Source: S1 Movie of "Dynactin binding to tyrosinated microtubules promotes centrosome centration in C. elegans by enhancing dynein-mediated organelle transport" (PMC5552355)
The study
Dynactin is an activator of the microtubule motor dynein and can itself bind microtubules. The authors use genome editing and RNAi in C. elegans, with live imaging of early embryos, to test what this microtubule binding contributes to dynein's functions in the first division.

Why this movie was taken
It is part of the basic description of where dynactin is found, before any perturbation. It shows a one-cell embryo, described as in metaphase, with no mutation or RNAi treatment stated. Left panel: merge of GFP::DNC-2 (green; the p50 subunit of dynactin, tagged at its endogenous gene) and EBP-2::mKate2 (red; made from a transgene, a marker of growing microtubule plus ends). Right panel: the GFP::DNC-2 channel alone, in grey, same embryo. Anterior is to the left. Each frame is a single confocal section through the embryo centre, one every 0.4 s; 123 frames, no clock printed. Playback 30 frames per second. Scale bar 10 µm.

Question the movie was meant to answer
Where is dynactin in the one-cell embryo at this stage, and how does its signal compare over time with that of EBP-2?

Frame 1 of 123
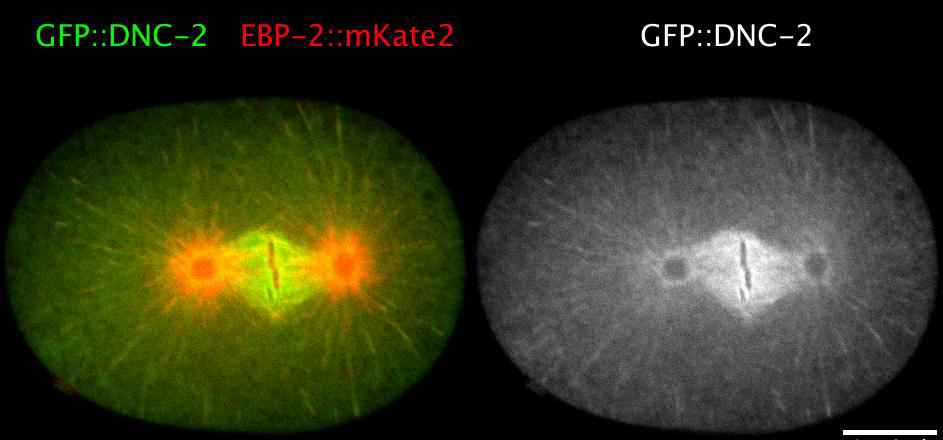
This is a one-cell C. elegans embryo in metaphase, with its spindle lying along the anterior-posterior axis. Two centrosomes nucleate microtubules inward to the chromosomes and outward as asters. From other work, dynein walks toward microtubule minus ends, and cortically anchored dynein pulls on astral microtubules to position the spindle. Dynactin activates dynein; its p150 subunit provides microtubule binding, so GFP::DNC-2 (p50) reports the complex, not binding itself. EBP-2 marks growing plus ends. The unperturbed movie asks where dynactin sits and whether it accompanies those ends, a baseline for later tests of microtubule binding.

Most chromosomes are congressed into a narrow plate, seen as a slit excluding DNC-2, but one short chromosome segment lies just off its end, so alignment may not be complete. The spindle, about 15 µm between poles, already lies posterior of the cell centre. DNC-2 is strongest across the spindle, and slightly brighter still along both flanks of the plate and of the stray segment. Those flanks probably include kinetochore dynactin, since dynein and its cofactors gather at kinetochores lacking microtubules in this embryo (PMC5818066); microtubule-bound and matrix pools could contribute. EBP-2 instead dominates the centrosomes, probably because many microtubules start growing there, while DNC-2 is low in their cores and forms a faint rim. Short DNC-2 streaks radiate toward the cortex, many alongside EBP-2, suggesting dynactin on growing astral ends; one frame cannot show their movement.

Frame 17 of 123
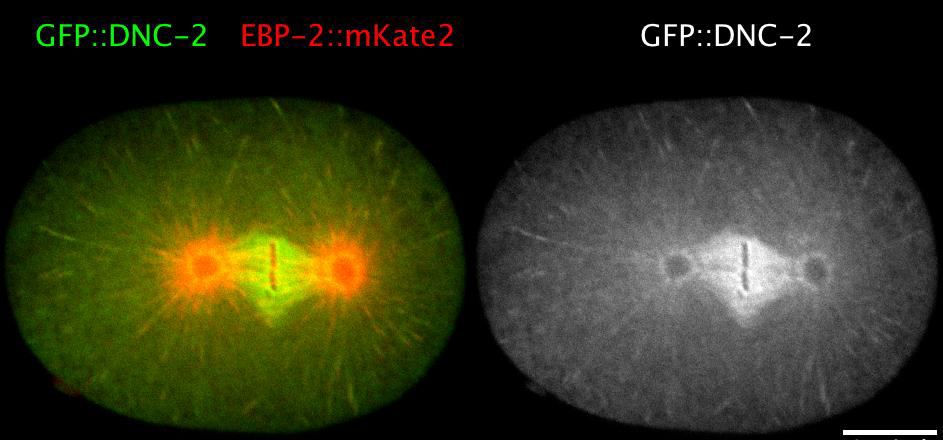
Dynactin travels outward with growing astral microtubule ends. Over these 6.4 s EBP-2 streaks advance from the centrosomes toward the cortex at roughly 0.6 µm/s, and many DNC-2 streaks run along the same paths at about the same speed. That co-movement makes dynactin at growing tips more than a static overlap. Far from the centrosome most EBP-2 streaks carry DNC-2; nearer to it the DNC-2 partner is weaker or harder to see against the background. Dynactin may build up as tips grow outward, or lower background may simply expose it.

The embryo stays in metaphase, with one plate and poles near 15 µm apart. The plate starts about 8° oblique and turns until it lies nearly square across the spindle, while the spindle itself tips by only 2-3° in the second half of the interval. The plate therefore turns more than the poles do, so chromosomes are probably still settling within the spindle, though a slightly different section could contribute. The stray segment, flanked by DNC-2, becomes smaller and less distinct beside the plate end but has not vanished; it may be aligning or leaving the section. The small spindle tip could come from unequal cortical dynein pulling or microtubule pushing.

The spindle DNC-2 pool and its low centrosome cores persist, so this distribution outlasts individual streaks.

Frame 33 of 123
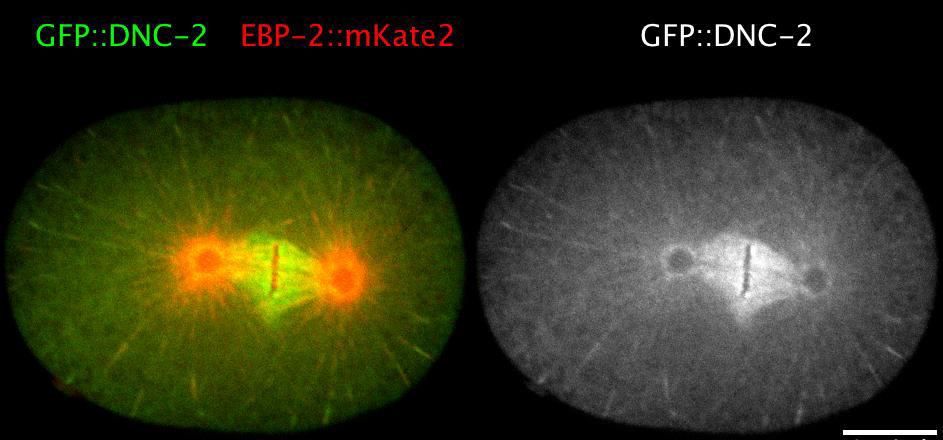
The spindle turns while the embryo remains in metaphase. The two centrosomes move in opposite lateral directions, the anterior by about 0.6 µm and the posterior by about 0.9 µm, taking the spindle from about 2° to about 8° off the long axis. The turn slows in the last 2 s or so. The chromosome plate tilts a few degrees in the same sense without splitting, and pole-to-pole distance holds near 14.5 µm, so this is torque on the asters rather than elongation. Unequal cortical dynein pulling on the two sides of each aster probably supplies it, perhaps an early stage of the rocking known from later in this division; one tilt without a clear return does not establish oscillation.

The stray chromosome segment stays just beside the plate end for about the first 3 s, with a DNC-2-bright spot between it and the plate, and by the end is no longer separate from the plate. This looks like late alignment, though the segment could also leave the section.

DNC-2 turns with the spindle and stays low in the centrosome cores, consistent with an association with the spindle structure. Astral DNC-2 streaks still accompany many EBP-2 streaks out to near the cortex.

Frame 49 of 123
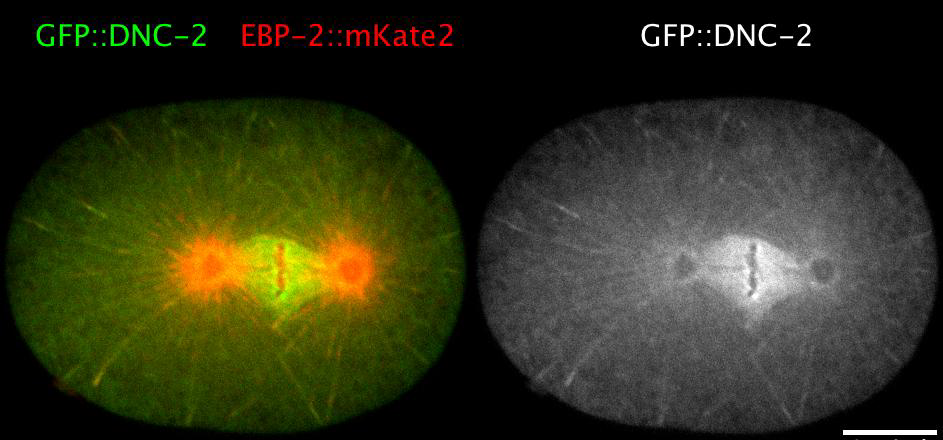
The spindle swings back, so the earlier tilt was reversible. After a pause of about 1 s, both centrosomes reverse their lateral movement fairly steadily, bringing the axis from about 8° off the long axis to within a degree or two. This return makes early rocking more plausible, but without an overshoot it could also be simple re-centring. Dynein pulling could restore alignment as the balance of engaged cortical motors changes; pushing by astral microtubules could help.

The whole spindle also moves about 0.5 µm posteriorly at nearly constant length, fitting the net posterior pull known at this stage from other work. The chromosomes remain one plate, though its outline is more irregular, perhaps because chromosomes are shifting or a different section is in view; sisters have not separated.

DNC-2 keeps its spindle pool and still accompanies EBP-2 on many astral streaks near the cortex. Its anterior centrosome rim and dark core are less distinct, probably because that pole is leaving focus.

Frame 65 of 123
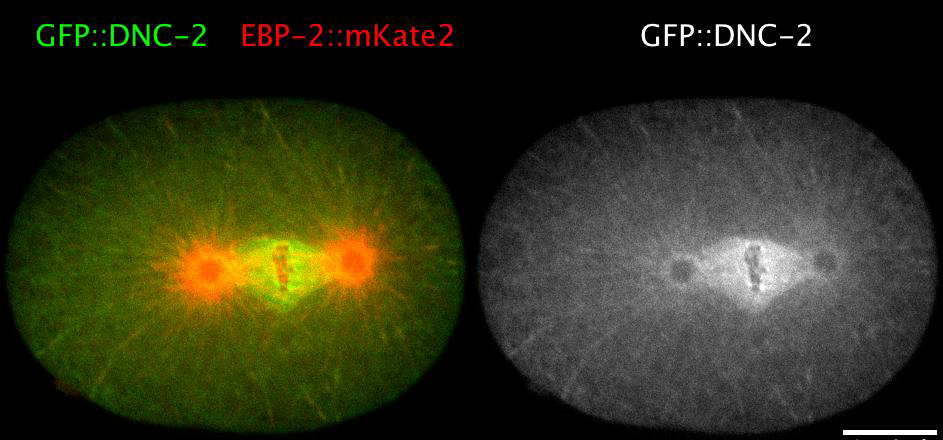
The spindle swings through the long axis and overshoots, which favours true rocking over the simple re-centring I had left open. The posterior centrosome continues its return movement and the anterior one shifts the opposite way, leaving the axis about 3-4° off on the new side. Most of the swing takes the first 5 s, then the tilt holds. Cortical dynein pulling that alternates between sides probably drives this, with astral microtubule bending or pushing as possible restoring forces.

The chromosome plate widens in the second half, and by the end part of it looks like two dark edges with DNC-2 signal between them. This could be the first sister separation, but plate twisting or a change of section would look similar. Pole-to-pole distance rises by about 0.4 µm after holding steady until now, which fits the very start of anaphase.

DNC-2 remains in the spindle, and an especially bright DNC-2 and EBP-2 streak shows what tip-bound dynactin does at its destination. The two signals advance together to the anterior cortex, reach it about 4-5 s into the interval, and both fade there by the end. The microtubule end has probably stopped growing, so EBP-2 and dynactin leave it together; whether dynactin is handed to cortical dynein cannot be seen.

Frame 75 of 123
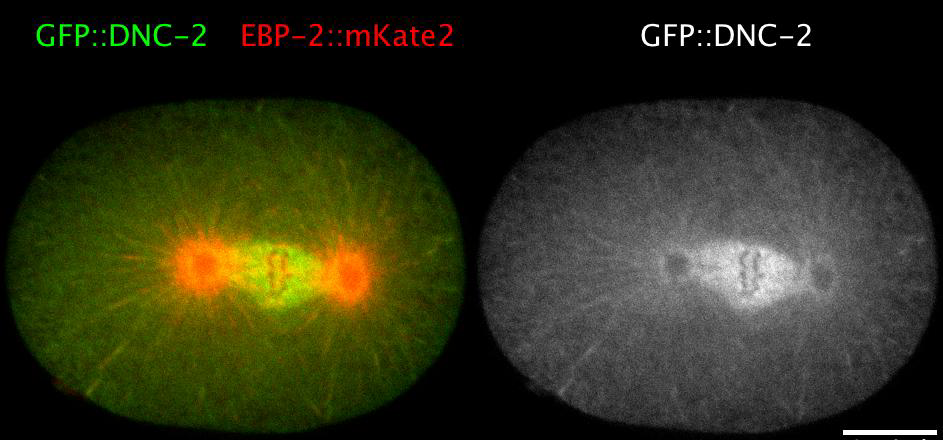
The embryo appears to be entering anaphase. The chromosome plate resolves along most of its length into two roughly parallel DNC-2-excluding bands, about 1.3 µm apart, with DNC-2 and EBP-2 signal between them. The gap becomes clearer over several seconds and persists as the spindle turns, so sister separation now looks more likely than the plate twist or section change I had left open. Separase cleavage of cohesin, known from other work, would release the sisters. The poles, about 14.5 µm apart through metaphase, now lie about 15.4 µm apart, so slow spindle elongation seems to be starting alongside sister separation.

The spindle also swings back through the long axis, from 3-4° on one side to 5-6° on the other. After a brief hold, the posterior centrosome moves laterally by roughly 1.6 µm, more than twice as far as the anterior one. This second reversal supports oscillation, and the asymmetry fits stronger posterior cortical dynein pulling.

DNC-2 stays around the separating chromosomes and on astral streaks with EBP-2, while remaining low in the centrosome cores.

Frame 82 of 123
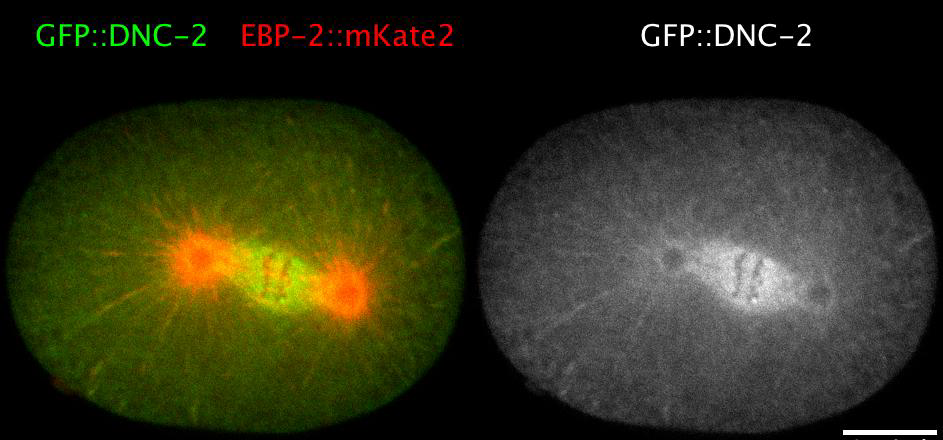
Anaphase is now under way. Over 2.8 s the two chromosome bands stay parallel and move about 0.4 µm farther apart while the spindle keeps turning, so this is progressive sister separation rather than a change of section. The poles move apart by a similar amount, to nearly 16 µm. Spindle elongation, through cortical pulling, midzone pushing or both, could therefore account for the separation here. EBP-2 signal between the sisters is consistent with microtubules growing in the new midzone.

The spindle continues its swing from about 5° to 13-14° off the long axis, beyond the earlier 8° extreme, at a steady pace of roughly 3° per second. The posterior centrosome moves about 1.6 µm laterally, nearly three times as far as the anterior one. This growing, posterior-biased rocking fits the stronger posterior dynein pulling known in anaphase, though forces are not measured here.

DNC-2 stays around and between the sisters, low in the centrosome cores, and on some EBP-2-positive astral streaks, so anaphase onset has not visibly redistributed it.

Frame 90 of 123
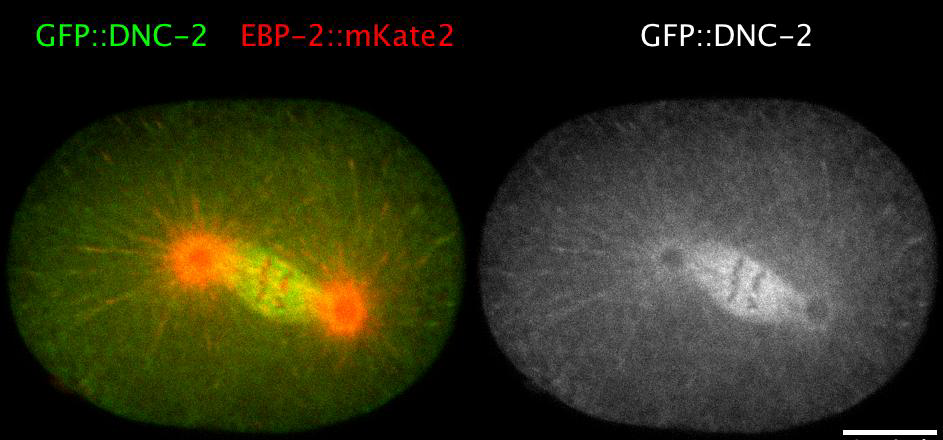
Anaphase rocking grows stronger, with the posterior centrosome now doing nearly all the moving. It travels nearly 2 µm sideways in 3.2 s at a fairly steady pace, while the anterior centrosome hardly moves, so the spindle pivots about its anterior end from roughly 13° to 20° off the long axis. This asymmetry supports stronger posterior cortical dynein pulling, probably with one side of the aster still winning.

The sister sets keep separating at much the same pace as before, gaining a little under 0.5 µm to reach about 2.2 µm. The poles gain about 0.3-0.4 µm, to a little over 16 µm, so spindle elongation could supply most of this. Some movement of the chromosomes toward the poles may add to it, as reported in early C. elegans anaphase (PMC12621997), but the difference is too small to prove here. The chromosome bands look more broken, perhaps because the tilting sets cross the section differently.

DNC-2 still fills the spindle around and between the sisters and stays low in the centrosome cores. A DNC-2 streak several micrometres long already touches the posterior cortex at the start; it bends, then shortens and dims. This may be a microtubule buckling after meeting the cortex and then losing its dynactin or shrinking, though it could also be leaving the section. Other astral streaks with EBP-2 remain.

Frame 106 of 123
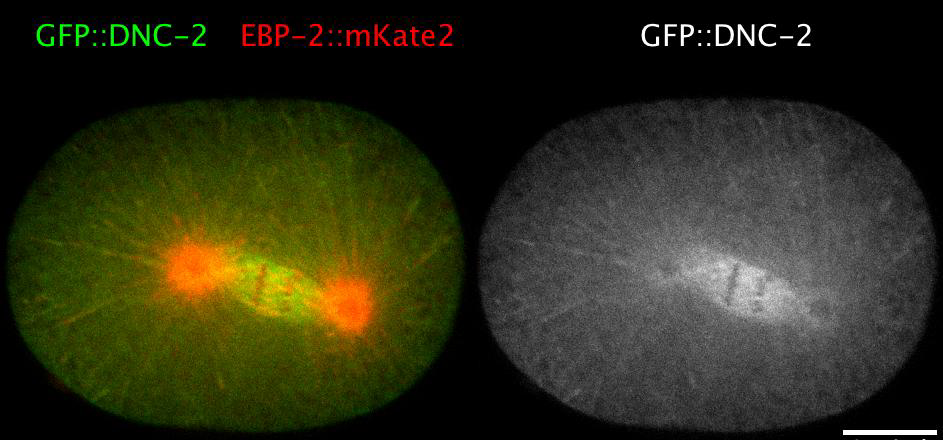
The spindle reaches its widest tilt and turns back, so anaphase rocking reverses again. The tilt peaks and holds near 22° until 3-4 s in, then falls to about 15°. In the return both centrosomes move about 1 µm laterally in opposite directions, so the posterior-dominated pivot of the last interval does not persist. As the posterior pole swings back, long EBP-2-positive astral streaks reach toward the side it approaches. Cortical dynein there could be pulling it, but bent or compressed microtubules on the far side could also push.

The sisters separate by roughly another 0.9 µm, to about 3 µm, while the poles gain about 0.5-0.7 µm, to nearly 17 µm apart. Elongation could therefore account for more than half of this separation, and slight movement toward the poles for the rest. The anterior set stays a nearly continuous band; the posterior one appears as patches, probably through oblique sectioning.

DNC-2 persists around and between the sisters and on some astral streaks with EBP-2. The DNC-2-poor centrosome cores blur, especially anteriorly, more likely as the poles leave focus than because dynactin enters them.

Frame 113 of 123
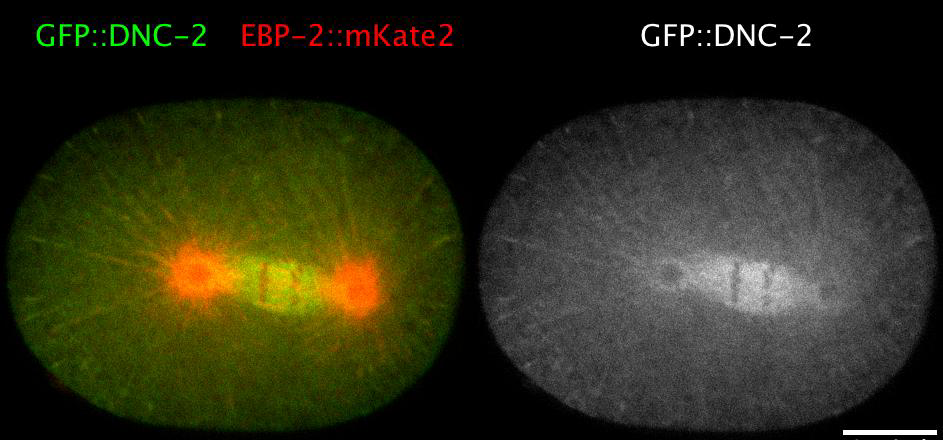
The spindle keeps swinging back toward the long axis, its tilt falling fairly steadily from about 15° to 6° in 2.8 s. The posterior centrosome again dominates, moving about 1.7 µm sideways against about 0.6 µm for the anterior one. Both poles also shift posteriorly, the anterior by about 0.25 µm and the posterior by about 0.8 µm, consistent with a net posterior pull from cortical dynein in addition to the rocking; astral microtubule elasticity could assist the return.

The sisters gain about another 0.3 µm, to nearly 3.4 µm, while pole-to-pole distance gains 0.1-0.2 µm and stays near 17 µm. The two increases are too close to what can be measured to tell spindle elongation from chromosome movement toward the poles; midzone pushing on the sisters is also possible.

The posterior chromosomes become a more continuous band and the anterior DNC-2-poor core with its rim sharpens, supporting oblique sectioning and focus as the earlier causes. DNC-2 remains in the spindle and midzone, and on short streaks near the cortex.

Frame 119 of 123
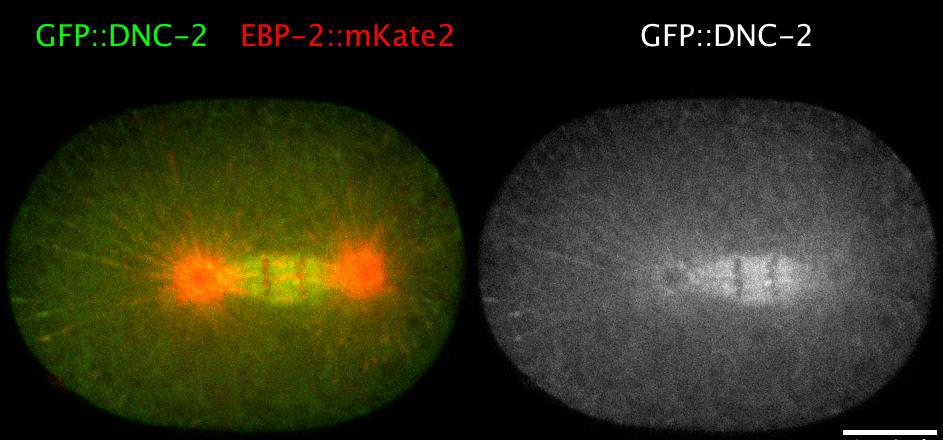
The spindle swings through the long axis and begins to tilt the other way, so anaphase rocking continues rather than ending in re-centring. Its tilt falls from about 6° to zero in roughly 2 s, then reaches 1-2° on the new side without slowing. The posterior centrosome moves nearly 2 µm sideways and the anterior one only about 0.3 µm, so motion remains posterior-dominated. Crossing the axis without stopping suggests that cortical dynein pulling still favours the side being approached, probably until the balance of engaged motors shifts.

The sisters gain about 0.3 µm, to nearly 3.7 µm, at close to the pace of the last interval. The poles edge toward 17.4 µm apart, so elongation appears to continue slowly, although the fading posterior core makes that pole hard to place.

DNC-2 stays around and between the sisters, and bright DNC-2 streaks accompany EBP-2 near the anterior cortex. The anterior rim remains visible, but the posterior DNC-2-poor core fades, probably as that pole leaves focus; DNC-2 filling it cannot be excluded.

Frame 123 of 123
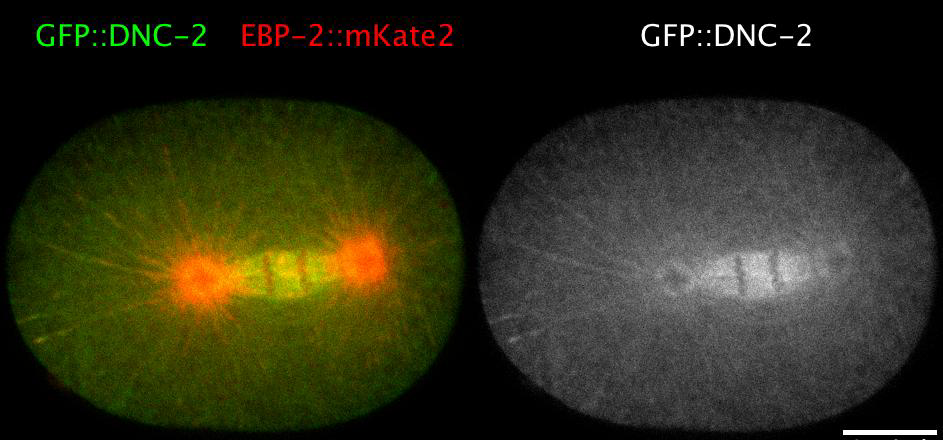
The spindle continues past the long axis, increasing its tilt from about 2° to 6° in 1.6 s as the posterior centrosome moves roughly 1 µm sideways and the anterior one hardly moves. Posterior cortical dynein probably still pulls harder on the side being approached, though astral microtubule pushing or elasticity could contribute. The movie ends before this swing turns around, still in anaphase with no furrow visible. Pole-to-pole distance stays near 17 µm and the sisters show no clear further separation.

The DNC-2-poor posterior core and its faint rim reappear, while the posterior chromosomes form a more continuous band; this supports focus drift over DNC-2 filling the core. DNC-2 remains around and between the sisters and accompanies EBP-2 on streaks reaching the anterior cortex. Across the movie, then, dynactin keeps a persistent spindle pool and appears on many growing astral ends, whereas EBP-2 dominates the centrosomes. These images show where the complex is, not whether its own microtubule binding puts it there.

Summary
Dynein, activated by dynactin, is known to pull on astral microtubules from the cortex and so position the one-cell spindle. Until about 22 s the embryo held one chromosome plate, with poles near 14.5 µm apart, while the spindle tilted, returned and overshot. The plate widened from about 22-24 s, two sister bands were clear by about 29 s, and they then parted at about 0.15 µm/s, slowing toward the end. Spindle elongation began at about the same time. Rocking grew, peaking near 22° at about 37-39 s, before the spindle swung back through the long axis and reached about 6° on the other side at 48.8 s. The posterior centrosome made most of the larger movements, consistent with stronger posterior cortical pulling, though forces were not measured. The poles ended a little over 17 µm apart and the sisters about 3.7 µm, with no furrow. Throughout, DNC-2 occupied the spindle and rode outward on many astral EBP-2 streaks but stayed low in the centrosome cores, whereas EBP-2 dominated the centrosomes.

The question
The movie answers both parts. DNC-2 lies across the spindle, slightly brighter along the flanks of the metaphase chromosomes, faintly around the centrosomes, and on astral streaks. Over time, EBP-2 streaks grow outward at roughly 0.6 µm/s, and DNC-2 moves with them: most EBP-2 streaks far from the centrosome carry DNC-2, fewer visibly do close to it. One bright pair travels together to the anterior cortex and fades there (frames 49-65). This supports dynactin tracking growing plus ends. The DNC-2 peak tends to sit about 0.2 µm behind EBP-2, which could be real or come from the two channels being recorded at slightly different moments. Dynactin is unlike EBP-2 at the centrosomes, where EBP-2 is strongest and DNC-2 low. Both patterns continue into anaphase, so the movie extends beyond the stated metaphase. A cortical dynactin pool is unresolved, and the role of dynactin's microtubule binding is untested here.

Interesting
1. DNC-2 forms a faint rim around a DNC-2-poor centrosome core. Dynactin may be excluded from the inner pericentriolar material, or bind microtubules or their ends outside it. I am confident of the pattern, less of the cause. Co-imaging SPD-5 and tubulin, then depolymerizing microtubules, would test it.

2. The flanks of the plate, and of a segment lying off it at the start, are brighter in DNC-2 than the nearby spindle, and the plate's excess weakens by anaphase. This is probably kinetochore dynactin leaving as chromosomes attach; microtubule ends in the spindle could look similar. The spindle's contrast over cytoplasm also falls, by about a tenth, beyond the roughly 13% cytoplasmic dimming that bleaching could explain. Confidence is moderate for the flanks and low for the fall. Co-imaging a kinetochore marker, with Spindly depletion, would test it.

3. Tilting reverses before sisters visibly separate, then grows in anaphase. Cortical pulling may already be unbalanced in metaphase. I am confident of the timing, moderately of the cause. Centrosome tracking in more embryos, with GPR-1/2 depletion and cortical laser cuts, would test it.

